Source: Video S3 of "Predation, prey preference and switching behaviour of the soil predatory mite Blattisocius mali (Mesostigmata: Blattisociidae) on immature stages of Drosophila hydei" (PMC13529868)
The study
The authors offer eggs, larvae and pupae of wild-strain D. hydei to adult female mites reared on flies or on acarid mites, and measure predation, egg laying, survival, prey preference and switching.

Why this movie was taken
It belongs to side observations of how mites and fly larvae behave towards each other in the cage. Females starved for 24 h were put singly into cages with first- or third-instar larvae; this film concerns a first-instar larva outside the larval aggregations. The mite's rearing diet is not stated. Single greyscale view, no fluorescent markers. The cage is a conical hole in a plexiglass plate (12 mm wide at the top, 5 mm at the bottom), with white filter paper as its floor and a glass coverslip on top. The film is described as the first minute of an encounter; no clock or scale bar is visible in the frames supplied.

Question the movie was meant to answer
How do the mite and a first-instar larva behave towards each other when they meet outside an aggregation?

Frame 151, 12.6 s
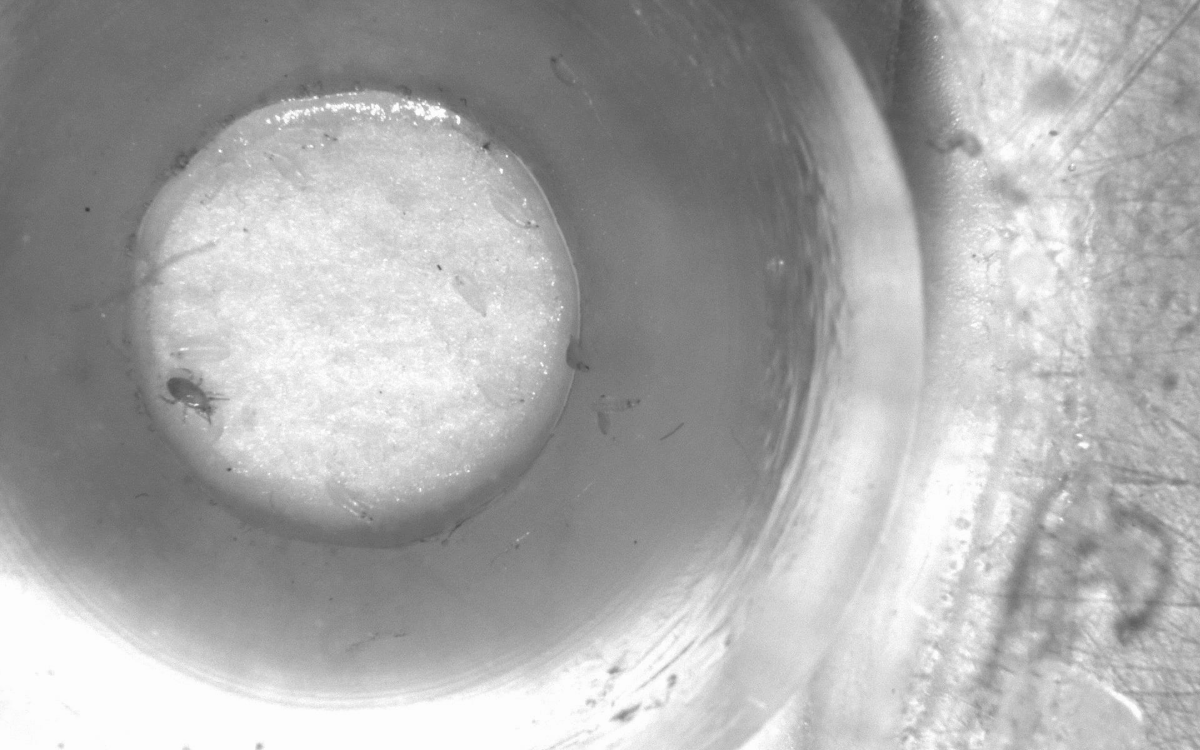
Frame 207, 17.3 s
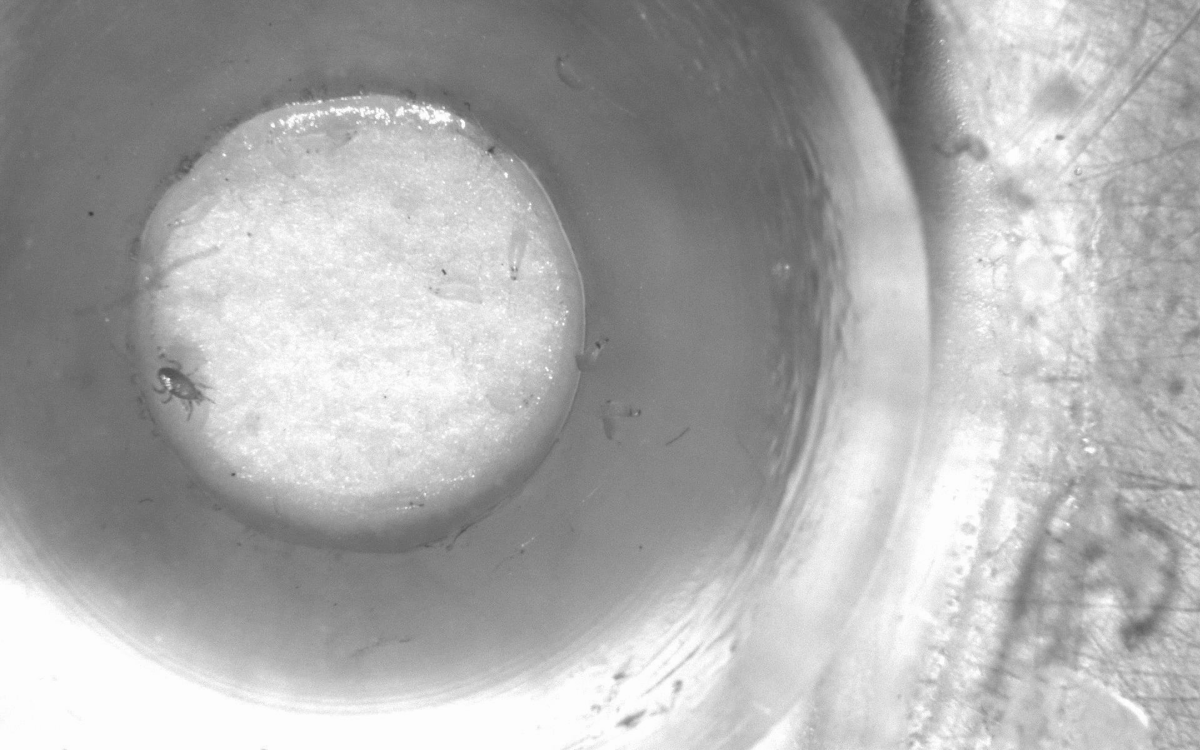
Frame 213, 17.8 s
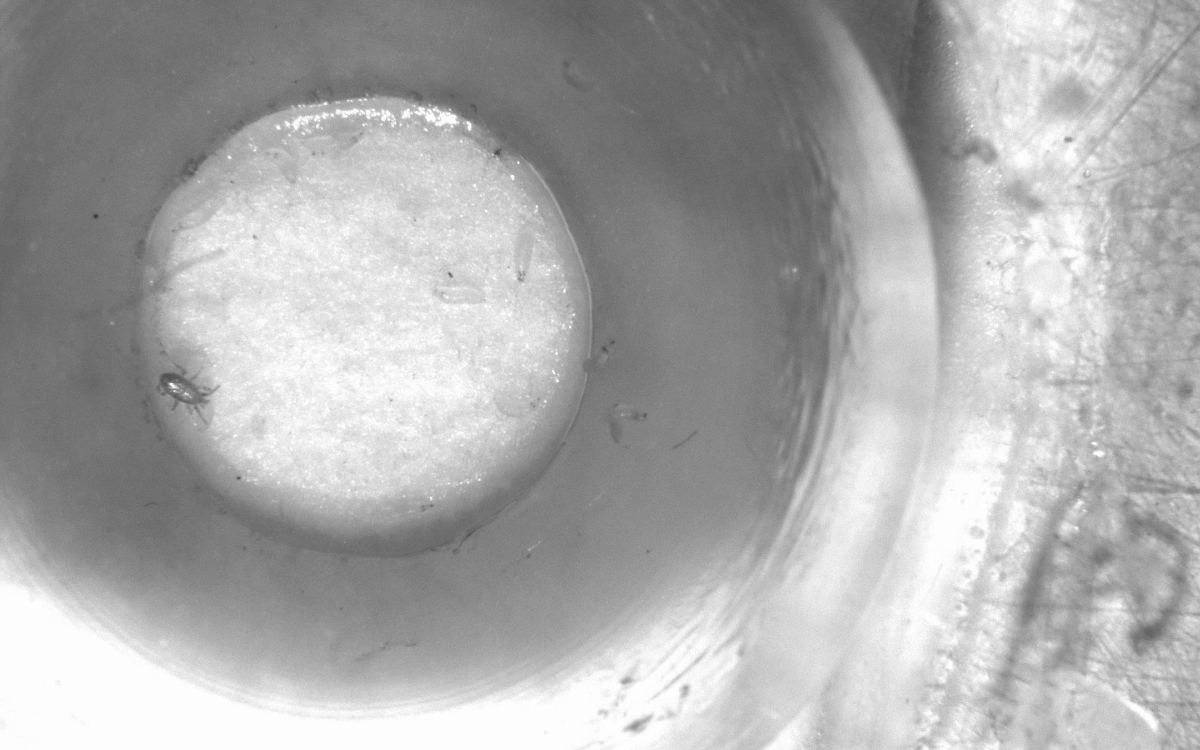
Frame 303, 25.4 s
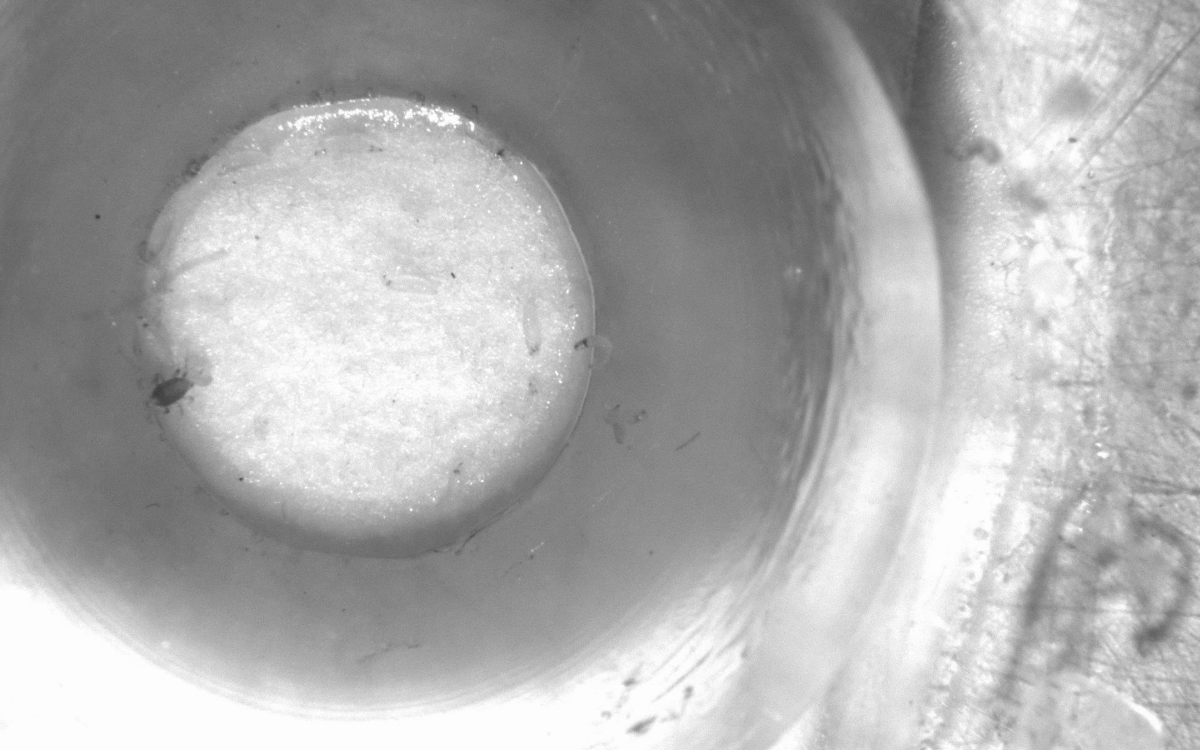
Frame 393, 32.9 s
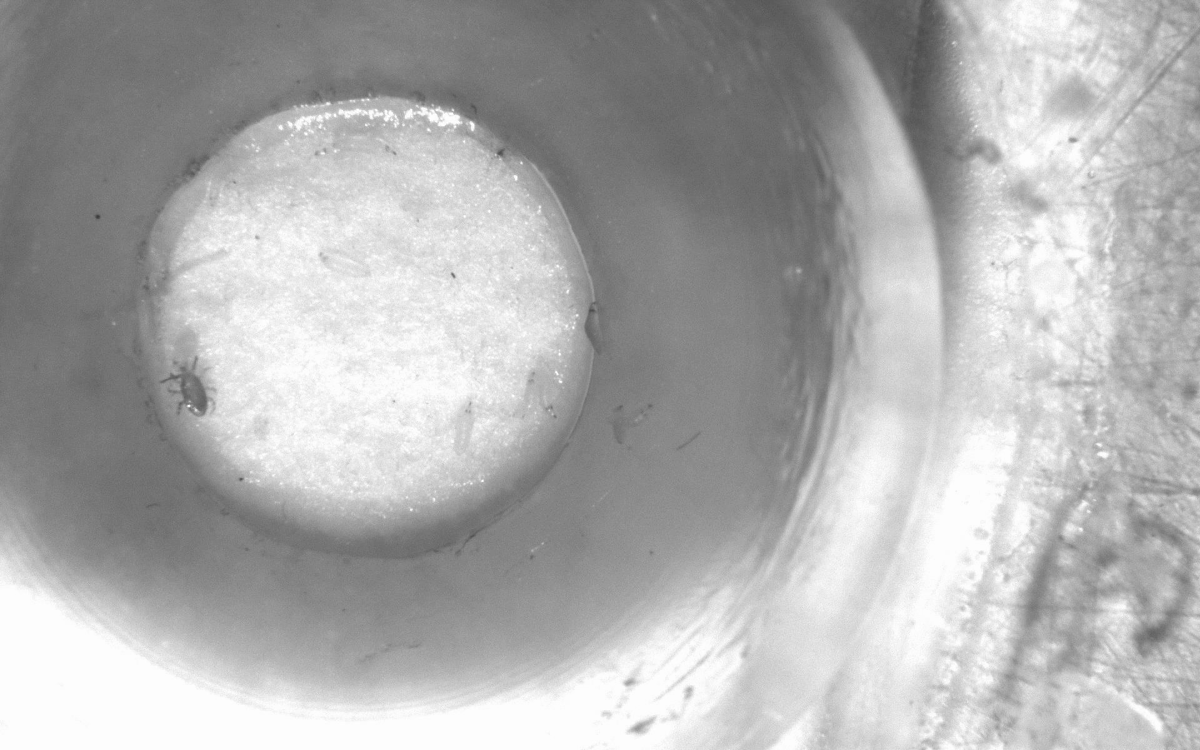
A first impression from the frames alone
Captor turns almost full circle around its own mouthparts in about 3 s without visibly losing the prey. The mite turns through roughly 325 degrees in one sense. Its rear sweeps much farther than its mouthparts, and a pale curled or stretched body is at its front end before and after. A body pivoting on fixed chelicerae would move this way. The power could come from the larva thrashing, so that prey of the mite's own length swings its captor. It could also come from the mite walking round the bite to twist the prey or gain leverage, a tactic the background does not describe. A turn in one sense only is harder to explain by alternating left-right bends, so active circling deserves a test. That preference is inference.

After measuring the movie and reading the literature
Mite turns full circle around its gripped prey
In one filmed fight, a mite gripping a fly larva swings almost all the way round its own mouthparts in about three seconds, then turns about halfway back some six seconds later, which fits the authors' own remark that the mite can rotate a larva one way and then the other.

What cannot be settled comes first. The cause needs fast film of leg steps against larval bending, and a control with dead prey; neither exists here. A free-mite control in Video S1 was tried and failed. What follows rests on one mite and one first-instar larva.

The described movement is real. In Video S3 the Blattisocius mali female turns 332 degrees clockwise between frames 267 and 303, about three seconds; reading error leaves 318 to 346. The stage is still and no decoded frame is repeated there. The least-moving part of the mite is its front tenth. Its rear wanders about four times as far, and for the middle 155 degrees the mouthparts stay within 12 pixels, under a quarter of a body length. The pivot is not perfect: the mite shifts at the start, and the front jumps about 16 pixels near the end. A pale larva lies at the front in 21 of 21 decoded frames from 265 to 305. Release and recapture is unlikely but not excluded, since every second frame was not decoded.

The reader argued that a turn in one sense is hard to explain by alternating bends. But about six seconds later the mite turns 185 degrees the other way, larva still at its front (frames 379-433). In Video S4, with a third-instar larva, there is one smaller turn of about 126 degrees and no full circle.

Who powers it? Two readings favour the mite. While the straightened larva sweeps roughly 65 degrees, the mite turns only about 9. And leg tips move much less than they would if carried round with the body: at most 4 against 10 pixels, and 11 against 32. These are hand readings of one event. Against it, the larval sweep comes just before the mite's fastest turn and may pull or cue it, and the foreleg did shift. A pattern I first favoured, turning while the larva is curled, fits S4 but fails in the reverse turn, where the larva is stretched out as the mite turns about 60 degrees. I have dropped it. Mite-driven or mixed turning is put at 0.6.

The source paper already states the main point. Its supplement, read in full, says females could rotate the larva alternately in one direction and the other, limiting its mobility, and cites this film. What is left is geometry: the angle, the speed, the pivot and the size of the return. The nearest other paper opened, PMC10531691, gives feeding rates on the same prey, with no rotation in the passages returned.

Verdict: a real movement, cleanly measured once, of a kind the authors describe; low interest.

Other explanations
1. Larva swings the mite passively, about 0.25. For: prey about as long as the mite; sweep before the fast phase; in the reverse turn the stretched larva and mite turn together. Against: mite nearly still during the 277-281 sweep; leg tips not carried with the body.
2. Release and recapture, about 0.1. For: only every second frame decoded; front jumps at 293-295. Against: larva at the front in 21 of 21 decoded frames, 265-305.
3. A second larva on the wall disturbs the mite, about 0.05 as sole cause. For: it lies close behind throughout. Against: it is farther away during the reverse turn. Contact not resolved.
4. Stage movement, splice or tracking error: excluded for the turn itself.

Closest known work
PMC13529868 (source; supplement in full, text in passages): same mite, prey and film; already says the mite rotates the larva one way and then the other. What is left: the size (332 deg in 3 s), the pivot near the mouthparts, and the 185 deg return.
PMC10531691 (opened in passages): B. mali eats first-instar D. hydei; feeding rates, no rotation in the passages returned.
PMC13634003 (opened): B. mali intraguild predation; no match for rotat, struggl, defen, video or chelicer.
PMC11357356, PMC5869015 (search openings only): larvae bend and roll when hurt; no mite.
Three further searches gave nothing closer.

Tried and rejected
Strict-threshold tracker: lost the mite in 163 of 358 frames; replaced, but the turn was measured by hand because masks merge with larva and legs. First S4 tracker failed and was redone. Free-mite control in S1 failed: tracked in 1 of 182 frames, so whether an unburdened mite also turns about its front is unknown. Link between larval curling and turning: dropped after the reverse turn was viewed frame by frame. The larva is too faint to segment. Step-by-step timing of legs and larva is not possible at 6 decoded frames/s.

